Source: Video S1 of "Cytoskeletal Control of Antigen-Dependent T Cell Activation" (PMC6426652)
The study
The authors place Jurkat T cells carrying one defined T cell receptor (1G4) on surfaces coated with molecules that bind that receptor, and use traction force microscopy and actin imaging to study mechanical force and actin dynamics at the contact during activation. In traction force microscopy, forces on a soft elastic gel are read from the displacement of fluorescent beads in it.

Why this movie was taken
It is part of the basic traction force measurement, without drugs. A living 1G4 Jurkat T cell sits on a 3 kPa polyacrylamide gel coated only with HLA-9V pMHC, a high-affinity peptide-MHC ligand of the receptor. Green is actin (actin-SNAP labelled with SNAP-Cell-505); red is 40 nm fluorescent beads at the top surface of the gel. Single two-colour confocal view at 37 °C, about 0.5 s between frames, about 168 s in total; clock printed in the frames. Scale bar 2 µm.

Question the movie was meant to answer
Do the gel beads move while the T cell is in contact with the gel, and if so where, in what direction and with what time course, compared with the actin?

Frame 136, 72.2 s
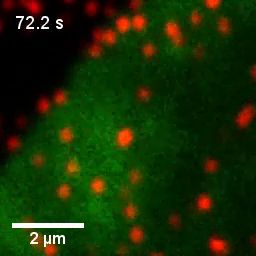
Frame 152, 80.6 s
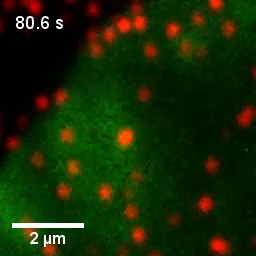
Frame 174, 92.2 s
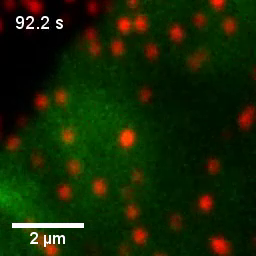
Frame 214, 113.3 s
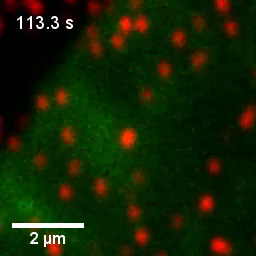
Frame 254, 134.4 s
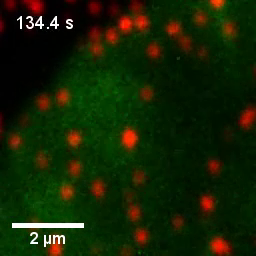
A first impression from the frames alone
A dragged bead moves up against or past a faint neighbour that does not yield proportionately. SEEN: from 81.7 to 92.2 s the pair's inner bead travels inward until it nearly overlaps a faint bead, which stays close to its place as the bead approaches. A similar encounter occurs near 110-120 s. Elsewhere, beads about half a micrometre from a strongly moving one can also barely shift. KNOWN: in a continuous elastic surface, displacement falls off smoothly around a patch of force and neighbouring points do not overtake each other. INFERENCE: either force sites are much smaller than the optical resolution with very large local strain, the faint bead lies deeper, or some beads sit on loose surface polymer or are themselves pulled through ligand on them. The last option would make standard traction inversion overestimate or misplace force.

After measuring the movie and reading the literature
Pulled gel bead passes neighbour that barely moves
Under one T cell, one marker bead was twice dragged about 0.8 micrometres until it drew level with and slightly past a fainter neighbour, which moved about a tenth as far; that is roughly what an elastic gel pulled at a spot about 0.1 micrometre in radius should do, but in a third, smaller pull of the same bead no neighbour moved measurably.

A T cell pulling on its receptor's ligand drags marker beads in the soft gel inward, then lets go. The first reader noticed one bead dragged up to, or past, a faint neighbour that seemed to stay put, and suspected very small force sites, a deep neighbour or loose attachment.

What could not be tested comes first: bead depth, bead anchorage and large-strain mechanics. The cause of the steep local motion therefore stays open.

The passing is real in 2 of 3 large pulls of one bead, in one cell. Jointly fitting five neighbouring beads, the dragged bead moves ~0.75-0.8 um inward by 92-94 s and snaps back within about two frames. At its peak it is 67 nm ahead of the faint bead, having begun 611 nm behind; at 113-123 s it gets up to 126 nm ahead. The beads pass abreast with a sideways gap of 0.2-0.3 um.

The faint bead does yield. It moves 76-93 nm, then 57-73 nm, in step with the pull (r=0.85); overlap could fake at most 11 nm. The proposed elastic half-space test works for the first passing: eight neighbours fit one ~95 nm source to 11-15 nm, and the faint bead, left out, is predicted at 64-68 nm. For the second passing only two neighbours agree; adding the bright partner breaks the single-source fit (chi2 62), probably because the cell pulls that bead too. The third pull speaks against: 357 nm at ~20 s moved neighbours by 2, 1, 11 and -5 nm, where a 95 nm source is disfavoured.

So a force site below optical resolution is the better explanation for the two passings (about 55%), with loose or bead-scale attachment alive (about 30%). The fitted traction, ~12 kPa, exceeds the gel modulus, so the radius is only an effective number. The bead also dims as it is dragged, suggesting height change.

Other movies are too coarse to show passing (0 of 3). In two of them, 9 of 9 listed neighbours of the five largest listed drivers moved 38 nm or less, but two smaller drivers had ratios of 0.34-0.38.

The paper calls the forces localized, models linear material and states a linear regime; Fig 1B shows these beads. I found no passing, neighbour coupling or anchorage test in what I read. Large local deformation as a traction-microscopy problem is known (PMC9216574). This is a modest methodological point from one bead pair, not new T-cell biology.

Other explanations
1. B is on locally soft or loosely bound surface polymer, or is itself pulled (~30% as main cause; ~40% as contributor). FOR: ~20 s pull, 357 nm with no measurable neighbour motion; implausible strain for uniform gel; beads were dried on PLL-coated glass and peeled off at the gel surface. AGAINST: elastic return to nearly the same place; far field of encounter 1. Far-field data cannot separate a tiny patch from a soft anchorage. Needed test (bead pulling without a cell) not possible here.
2. C lies deeper (~10%). FOR: faint throughout. AGAINST: moves as much as a surface bead is predicted to. No z-stack, so not excluded.
3. Tracking, overlap or drift artefact (<5%). Beads are visible apart before and after; overlap bias <=11 nm.
4. Focus change: B's dimming follows its displacement (r about -0.85); it may mean height change but does not create 0.8 um lateral motion.
5. Freely sliding or detached bead (<5%): it snaps back.

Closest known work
Nearest opened: PMC9216574 (passages): large, highly localized deformation on soft gels breaks standard bead tracking; simulated ~10-12 kPa spots and fibroblasts on 4 kPa silicone. Same: large local deformation missed by standard methods. Different: focal adhesions, tracking failure; no bead passing or anchorage in the passages read. PMC6426652 (source, opened): same beads, localized load-fail events; no passing or neighbour coupling. PMC8041833 (opened, passages): bead density and window limits in TIRF-SIM TFM, authors overlapping with the source. Listing only, not opened: PMC5325618 (tractions misestimated), PMC11057034 (particle-hydrogel interface compliance). Left as new: only the measured passing of one bead pair and its neighbour coupling in a T-cell load-fail event. The search covered only open titles and abstracts.

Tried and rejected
First five-bead fit returned nothing, redone faster. Automatic B/C labels after 123 s rejected. D 'jump' at 158 s rejected as the fit moving to another bead. Short-window fit of the ~20 s pull (30 nm radius, far-field noise ~1.1 px) replaced by plateau measurement with ten reference beads. Using A in encounter 2 gave chi2 62 and is reported as against a single source. Automated tracks in the main movie lost B. A convex C-versus-B curve is not claimed: baseline errors ~10 nm. Depth and anchorage tests impossible with these data; a finite-strain model was not run.

